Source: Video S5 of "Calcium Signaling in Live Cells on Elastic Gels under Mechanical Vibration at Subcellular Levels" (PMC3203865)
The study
The authors culture human umbilical vein endothelial cells (HUVECs) on soft, fibronectin-coated polyacrylamide gels (about 20 kPa). They vibrate a glass probe in the gel near a cell, without touching it, and follow calcium inside the cell.

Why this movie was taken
It is an example of one cell imaged before and after the stimulation, apparently with no drug (not stated in the caption). The cell expresses an improved Cameleon FRET calcium biosensor (ECFP/YPet). Left: DIC view of cell and probe; the probe is placed below the cell in the image, its tip about 13 µm from the cell edge and 25 µm deep in the gel, and vibrates horizontally at about 140 Hz. Right: colour map of the YPet/ECFP emission ratio, which rises when calcium rises. No colour key is shown. Imaging was paused to place the probe and resumed immediately after the vibration was triggered. 40x objective, about 37°C. Frame interval not given, no clock. Scale bar 25 µm.

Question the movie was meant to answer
Does calcium in the cell change after nearby gel vibration, and if so where and for how long?

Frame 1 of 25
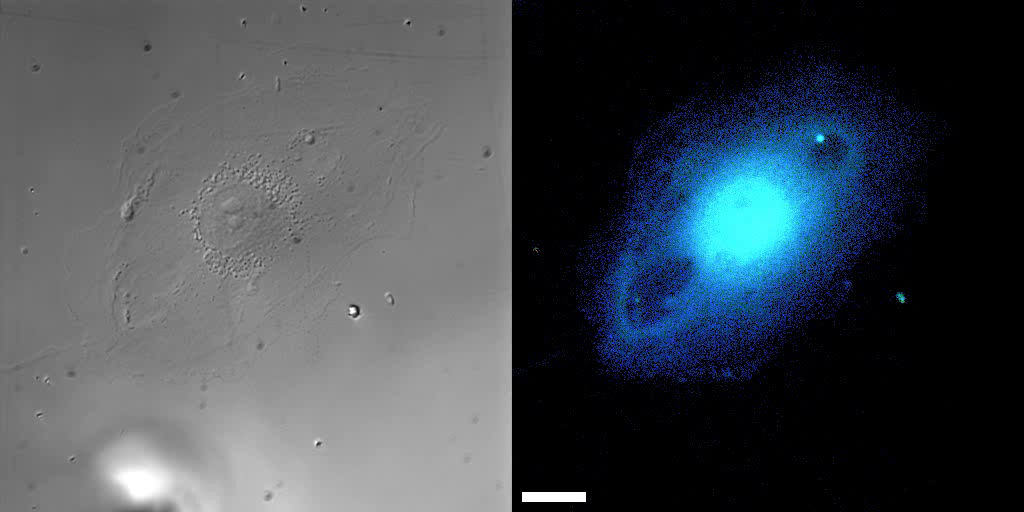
A single, widely spread endothelial cell, with no other sensor-bearing cell in view, is probably at rest here. In life, such cells line blood vessels and turn mechanical force into calcium signals. They hold cytosolic calcium near 100 nM by pumping it out across the plasma membrane and into the ER. Force reaching integrins, here bound to fibronectin on the gel, can be carried by actin to stretch-sensitive channels or to ER release machinery, and calcium then rises. The experiment asks whether shaking the gel alone, without touching the cell, can trigger this.

The nucleus, with two nucleoli, sits in a collar of granules, probably vesicles and other organelles, while the surrounding cytoplasm thins into broad lamellae. The out-of-focus probe lies beyond the cell's edge, but its presence does not prove vibration has begun, since the DIC view may be a still.

The Cameleon's displayed hue grades smoothly from the nuclear region to the lamellae, but it follows brightness so closely, wherever in the cell it is read, that the grading need not be a calcium gradient. Calcium at rest is therefore best judged by change from this frame. The bright centre probably reflects more sensor in the thick nuclear region rather than a calcium hotspot. The two dark ovals toward the cell's ends are probably sensor-poor: very thin cytoplasm or vacuoles.

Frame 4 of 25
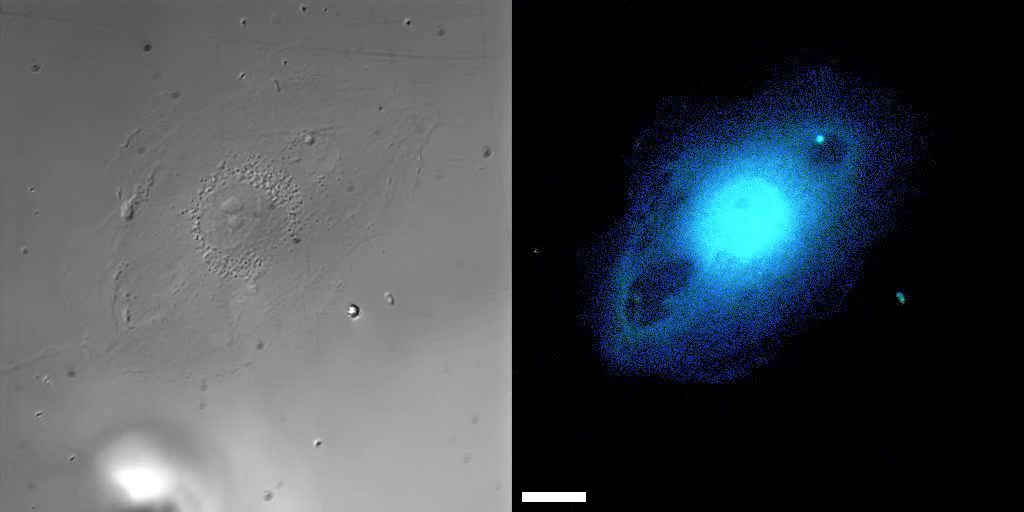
The cell holds its calcium low and steady until frame 3, then begins a faint local rise at frame 4 around the larger sensor-poor oval, at the end nearest the probe. The Cameleon's ratio is flat over frames 1 to 3 from the perinuclear region out to the lamellae, and at frame 4 it shifts slightly along that oval's rim only. A small local calcium entry or release could be starting there, although the sensor is sparse and one frame cannot settle it. Elsewhere this looks like a resting baseline in which pumps and leaks balance, and the frames alone cannot say whether vibration has begun.

The bright centre shrinks over frames 2 and 3 and partly recovers at frame 4 without a hue change, so a small focus shift is likelier than bleaching or falling calcium. A small dim spot within it coincides with the larger nucleolus in DIC, suggesting that the dense nucleolus excludes the sensor and that the centre includes signal from in or over the nucleus.

The cell's thin margins change subtly, probably through ordinary actin-driven lamellar remodelling. The DIC view is therefore not a single still, as I suggested might be the case, and the probe was already in view when these frames were taken.

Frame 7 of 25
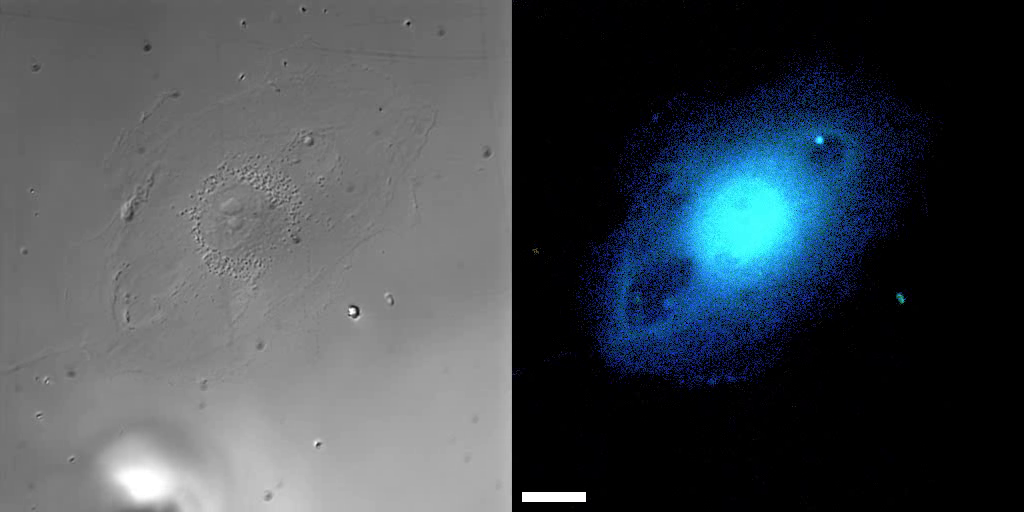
The cell makes a small, local calcium transient at the end nearest the probe, while the rest stays at baseline. The Cameleon's ratio shifts along the rim of the larger sensor-poor oval and the adjoining lamella, building on the faint shift at frame 4. It is strongest at frame 5, where the rim reaches more than halfway to the hue it would show under a large rise, halves by frame 6 and is gone by frame 7. The shift is upward if the map follows the usual low-to-high order.

A brief opening of ER release channels or of plasma-membrane channels could produce this, with pumps and buffers clearing the calcium before it reaches the cell centre. Ratio error where the sensor is sparse could mimic it, but the equally dim oval at the other end does not shift, and another cell in this study makes similar short-lived local rises at its edge before it is vibrated.

The frames give no sign of when vibration starts, so this is probably spontaneous. The cell's shape barely changes, apart from slight remodelling of its thin margins.

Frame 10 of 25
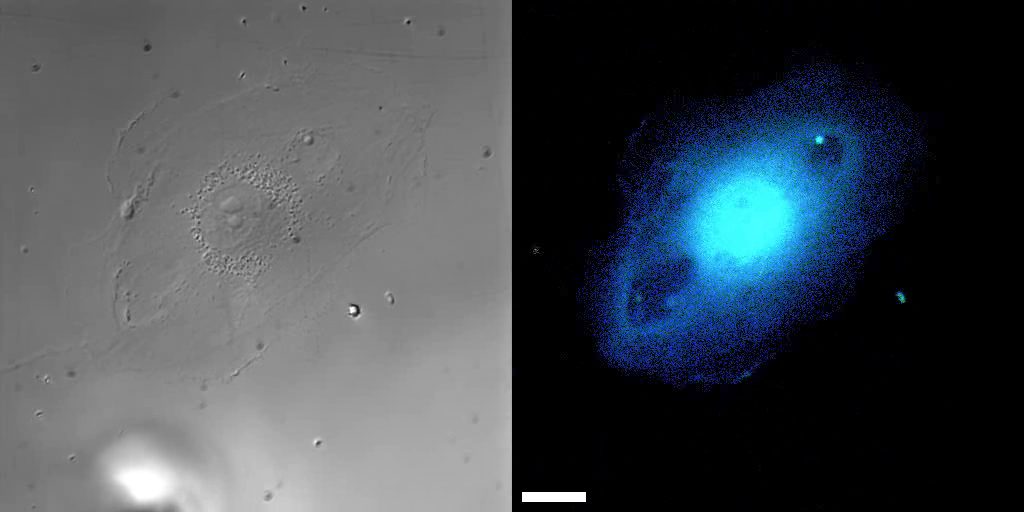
The cell is back at resting calcium but is remodelling its edges. Across frames 7 to 10 the Cameleon's ratio stays at baseline from the perinuclear region to the lamellae. The local transient around the larger sensor-poor oval does not recur, so it was isolated and set off no wave.

The margin facing the probe raises a small ridge, visible in DIC by frame 9 and clearer at frame 10. It is probably a ruffle, where Rac- and Arp2/3-driven actin lifts the membrane. The Cameleon picks it out as a thin rim, most simply because the fold is thicker and holds more sensor. Its slightly shifted hue is about what the map gives any brighter patch of resting cytoplasm, so it need not mean local calcium entry. The opposite margin also sharpens, so this looks like ordinary lamellar activity rather than a directed response to the probe.

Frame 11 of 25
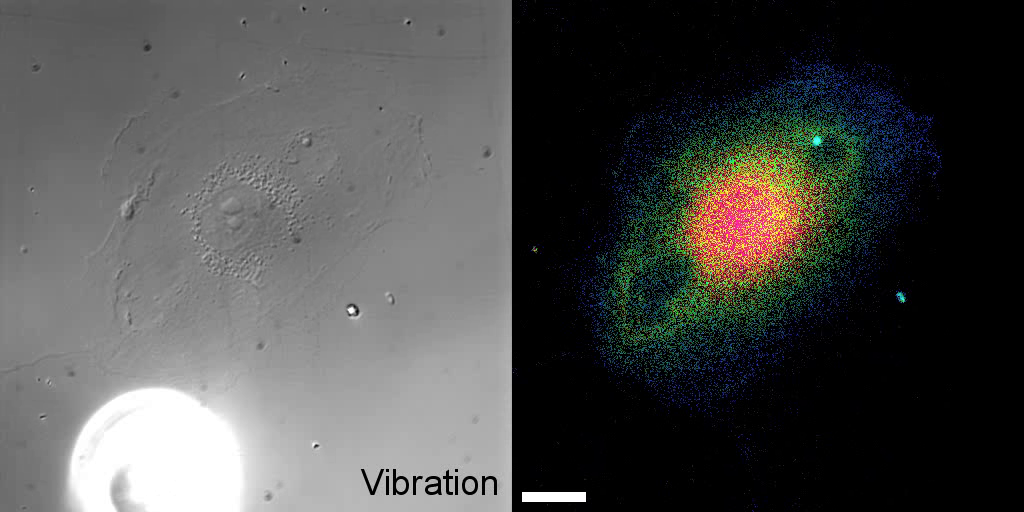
The cell has answered the vibration with a calcium rise across its whole body, assuming the map runs low to high. The Cameleon's ratio jumps far beyond baseline flicker, most strongly over the nucleus and perinuclear region. The rise is weaker in the lamellae and weakest at the tip farthest from the probe. A bright speck beside the smaller oval changes hue far less than the cytoplasm around it, and debris outside the cell does not change at all, arguing against a shift of the whole image. Because hue also follows sensor brightness in this map, the gradient is less certain than the rise.

Calcium probably entered through stretch-activated channels as gel strain reached adhesions and actin, perhaps followed by release of ER stores through PLC-generated IP3. In HUVECs on similar gels, knocking down the stretch-linked channel TRPM7 lowered the response to about 80% (PMC4422584), which supports a part for membrane channels. This movie cannot separate entry from release, nor show where the rise began, because imaging was paused.

The gel's own motion is brief: in the study's high-speed record it more than halves within about 0.1 s, so the cell has probably felt a short burst of shaking. The cell stays spread. Its probe-facing ruffle has flattened, and the sensor signal there blurs and reaches about 6 µm beyond the earlier margin, perhaps because the lowered probe drags or tilts the gel, or scatters light. The local rise at frame 5 was therefore spontaneous, if vibration began only now.

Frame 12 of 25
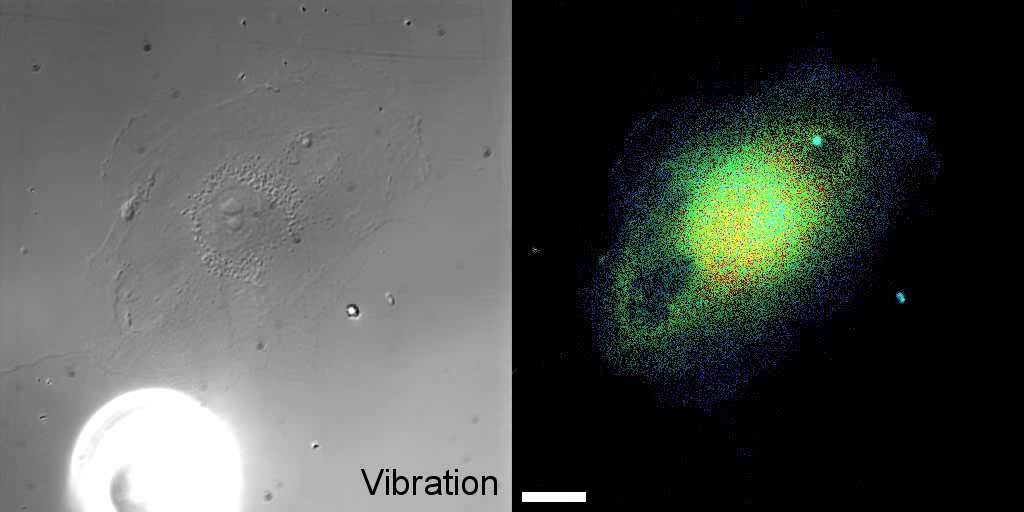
The cell is clearing calcium from its centre while calcium is still rising at the end farthest from the probe. In a single interval the Cameleon's ratio over the nucleus and perinuclear region drops well below its frame 11 level. Around the smaller sensor-poor oval and the lamella beyond it, the ratio instead climbs, and the far tip roughly doubles its rise. Debris outside the cell does not change, so both changes belong to the cell. Calcium released or admitted nearer the centre and the probe has probably spread to the far end by diffusion or by relayed ER release, arriving there last.

In the centre, plasma-membrane pumps and exchangers and SERCA uptake into the ER are probably outpacing supply as channels or IP3 receptors close. The label still reads "Vibration", but it probably marks the frames after the trigger. In HUVECs stimulated with a similar spring-driven probe, the shaking had already died away by the time of imaging a few seconds later (PMC4422584).

Recovery is uneven. Within the nuclear region the ratio is lowest on the side away from the probe and remains higher on the side facing it. Continued entry or release nearer the probe could explain this, but the late rise at the far end shows that distance from the probe is not the only control. The cell shows no contraction or retraction in DIC.

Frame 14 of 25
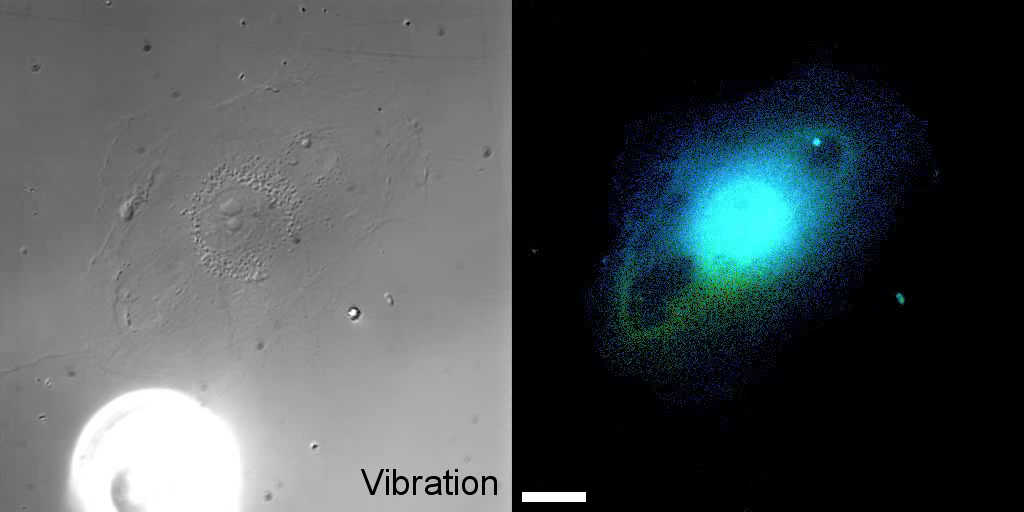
The cell has nearly ended its calcium transient everywhere except the side facing the probe. Across frames 13 and 14, the Cameleon's ratio over the nuclear region falls to near its pre-vibration level, although the display is near its ceiling there and could hide a small remainder. The perinuclear cytoplasm away from the probe, where the display is not saturated, has lost about nine-tenths of its rise. The nucleus has little clearance machinery of its own, so its calcium probably drains through nuclear pores as the cytosol is cleared. With the shaking itself probably long over, closing channels, IP3-receptor inactivation or partly emptied ER stores could each let pumps win.

The far end, which rose last, has also cleared. Recovery therefore spreads from the side away from the probe toward the side facing it. The last raised ratio lies beneath the nuclear region and around the larger sensor-poor oval, where it has hardly fallen. This suggests lingering entry or release near the strained gel, although slower local clearance or a slight offset between the emission images could also produce it. The cell stays spread.

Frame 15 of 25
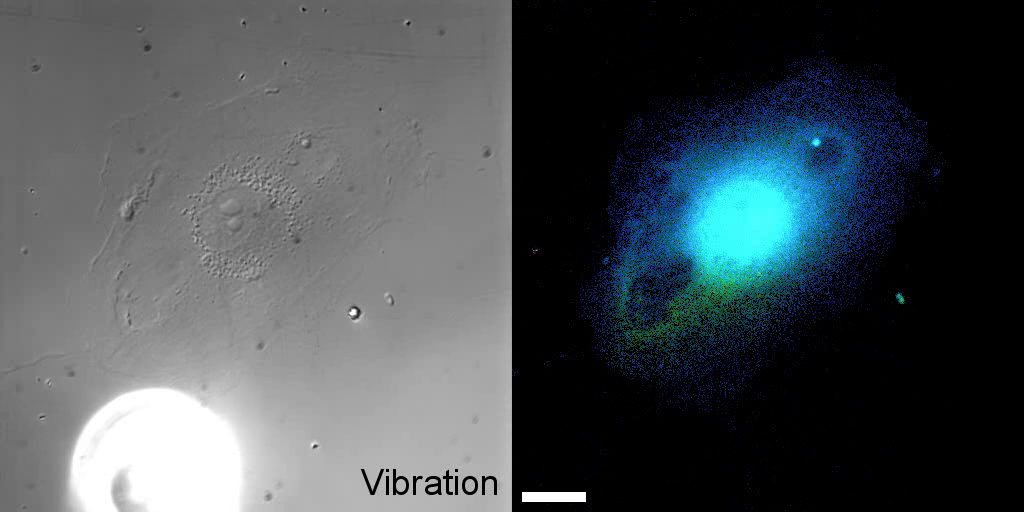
The cell is finishing its recovery everywhere but the probe-facing side, now in the thinner cytoplasm as well as the centre. The Cameleon's ratio reaches baseline across the far lamellae and around the smaller sensor-poor oval, while the nuclear region, already near baseline, barely changes. Calcium removal continues to exceed any new supply. Plasma-membrane pumps should work well in these lamellae, where much membrane encloses little cytoplasm.

The remaining raised ratio has contracted to a band from the probe-facing edge of the nuclear region to the near side of the larger oval, and the oval's outer rim is fading too. This shrinkage suggests that at least part of the band was real calcium now being cleared, since a fixed offset between the emission images would not shrink. Weak entry through channels near the probe, which still sits in the gel and may hold it strained, or slow local ER release, could maintain the rest. The cell's spread shape shows no clear response.

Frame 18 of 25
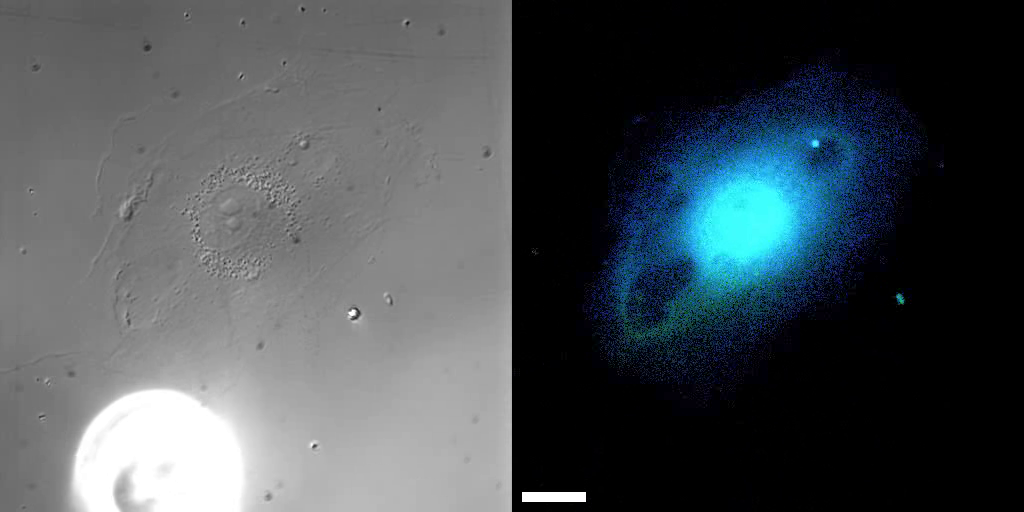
The cell is still clearing calcium from its probe-facing side, while the rest has returned to rest. The "Vibration" label disappears at frame 16, but the raised band between the nuclear region and the larger sensor-poor oval hardly changes then. It fades over frames 17 and 18 without reaching baseline: in the map's terms, the oval's probe-facing rim still keeps about half of its rise, and the band about a third. The Cameleon's ratio over the nuclear region and the far lamellae stays near baseline throughout.

The label's disappearance probably does not mark the end of shaking, which should have died away much earlier, and the probe itself stays in place. The slow local fade could reflect poor clearance in thin cytoplasm, waning ER release, or weak entry where the probe still holds the gel strained; these frames cannot separate them.

The cell shows no second calcium rise after the label goes, and it stays spread with only minor margin changes.

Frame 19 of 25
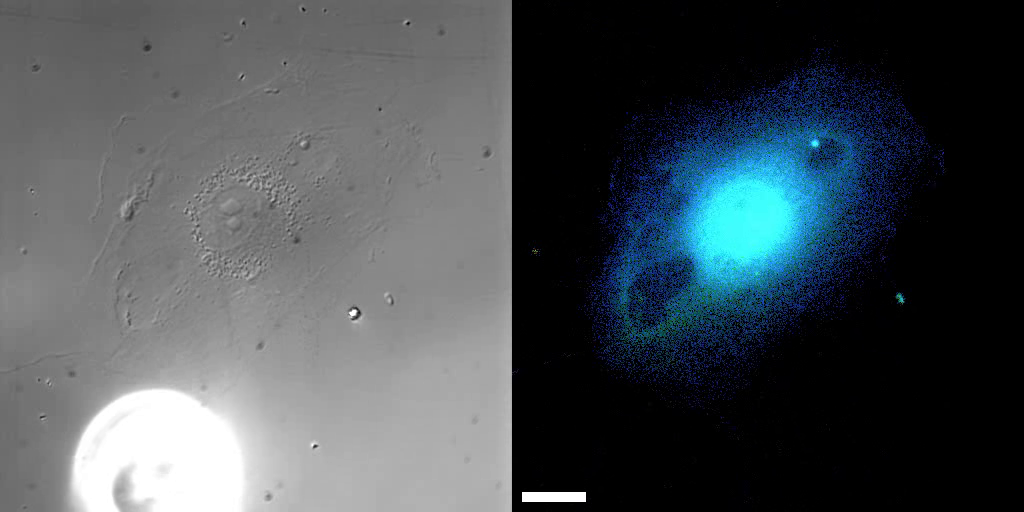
The cell is at rest away from the probe, but its probe-facing side is still recovering. Over the nucleus and the far cytoplasm the Cameleon's ratio does not change, so pumps and leaks seem to be back in balance there, with no rebound after the vibration label has gone.

The raised ratio along the probe-facing rim of the larger sensor-poor oval fades a little further but remains clearly above its level before vibration, as does the band beside it. Around the smaller oval there is no change. This rim also rose briefly and spontaneously before vibration, so the region may be prone to local calcium release or entry. Still, the present elevation has declined steadily since the response and is most simply its slow tail. Ratio error in thin cytoplasm could add to it.

The cell stays spread, with its granule collar and margins essentially unchanged, so the transient has left no visible contraction or retraction.

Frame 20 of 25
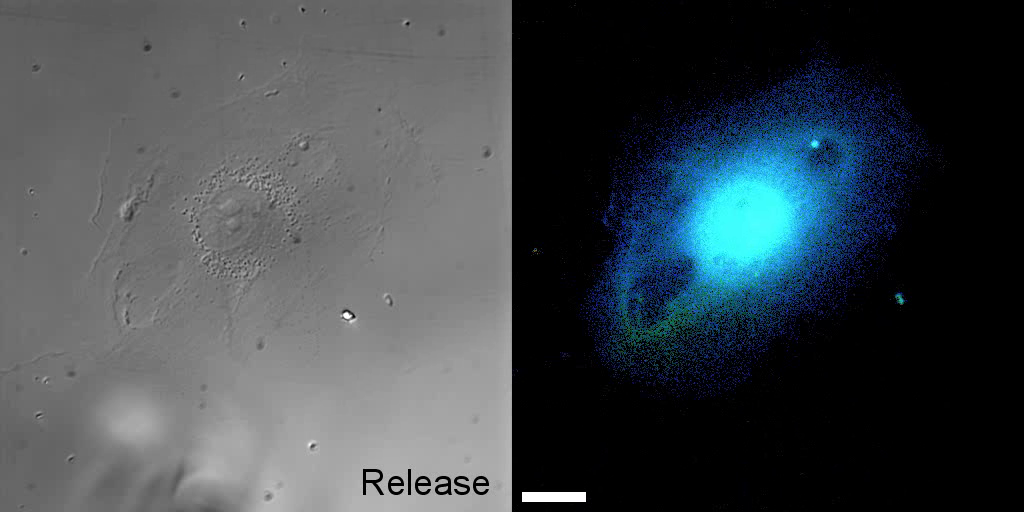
The cell makes a small, local calcium rise at its probe-facing end as the probe is released from the gel, but no whole-cell transient. Under the "Release" label the probe has blurred and shifted. The Cameleon's ratio steps back up along the larger oval's probe-facing rim and the adjoining lamella, reversing their slow decline. Over the nuclear region and far end it is unchanged. Local entry through stretch-activated channels as the gel relaxes could do this, buffered and pumped out before it recruits wider ER release. The same region rose spontaneously at frame 5, so coincidence is possible, and refocusing around the sparse sensor could add to it.

The sensor-bearing margin facing the probe, which had reached outward while the probe sat in the gel, is drawing back, as expected if the probe had been dragging the gel or scattering light.

Strands or folds running from the granule collar toward the probe-facing margin become clearer in DIC. They may reflect a cell surface adjusting as gel strain relaxes, although losing the probe's glare and a focus shift could reveal existing structures. The cell stays spread.

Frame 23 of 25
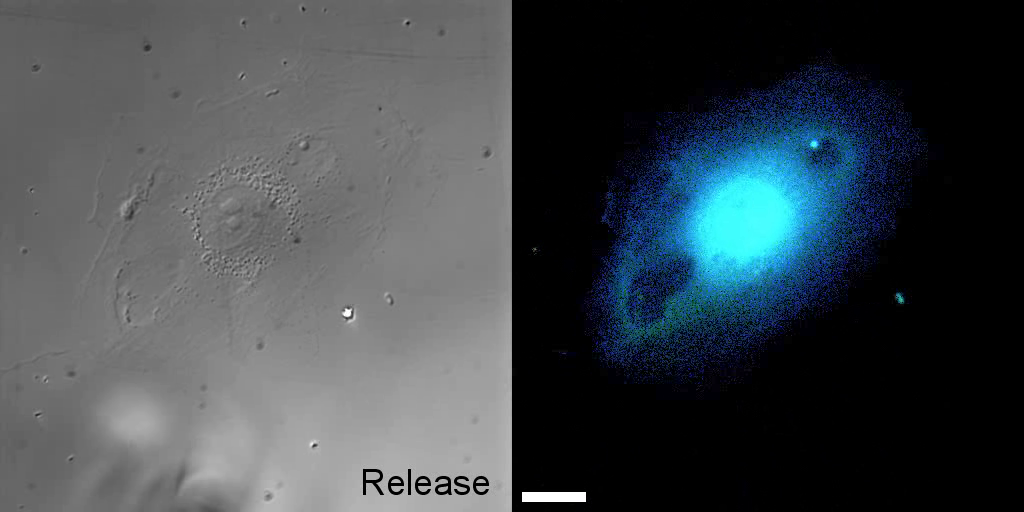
The cell lets its small local rise fade after the probe's release, and no delayed whole-cell transient follows. The Cameleon's ratio over the nuclear and far perinuclear region holds steady through frame 23, so unloading the gel has not recruited the wider release that may have amplified the vibration response.

The rise on the larger oval's probe-facing side weakens by frame 21 and returns by frame 22 to about its level just before release, which is still somewhat above the level before vibration. A small calcium entry as the gel relaxed, quickly pumped out, would fit this. So would the refocusing disturbance I mentioned, or a spontaneous local event like the one at frame 5, and one brief shift in sparse sensor cannot separate them.

The strands running from the granule collar toward the probe-facing margin fade in DIC, while the sharply focused debris beside the cell also changes its appearance. This suggests a change of focal plane, which weakens my idea that the strands reflected the surface adjusting to relaxed strain, although folds flattening is still possible. The cell remains fully spread.

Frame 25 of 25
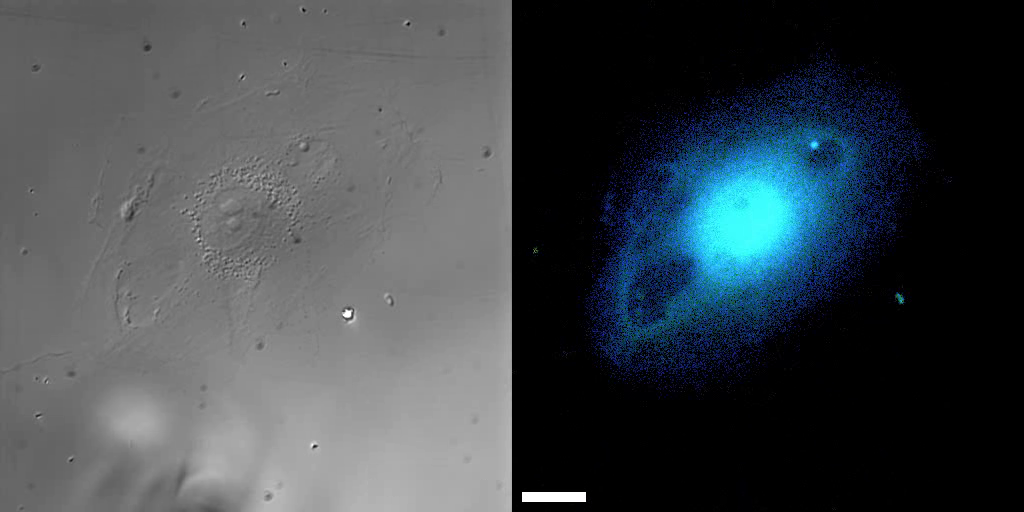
The cell ends the movie at resting calcium over most of its area, with no late whole-cell response to the probe's release. The Cameleon's ratio over the nuclear region and far side stays near baseline. On the larger oval's probe-facing side it falls a little further by frame 25 but is still slightly above its level before vibration, so recovery there is incomplete. The lamella facing the probe is also dimmer than before vibration, unlike the far side. If the map's brightness follows the sensor, this cytoplasm may have thinned or lost focus, and thin cytoplasm could clear slowly or give a less reliable ratio.

The bright centre shrinks and the nucleolus reappears as a dim spot, without a hue change. A focus shift is more likely than falling calcium.

The strands below the granule collar become somewhat clearer again while the nucleoli remain visible, so a focus shift alone may not explain their earlier fading, and slow surface folding is possible.

Overall, the cell made one whole-cell transient, strongest centrally, that cleared fast on the far side and slowly on the side facing the probe. It also made a local rise before vibration and a smaller one at release. The imaging gap hides the onset, and one cell cannot prove that vibration caused it.

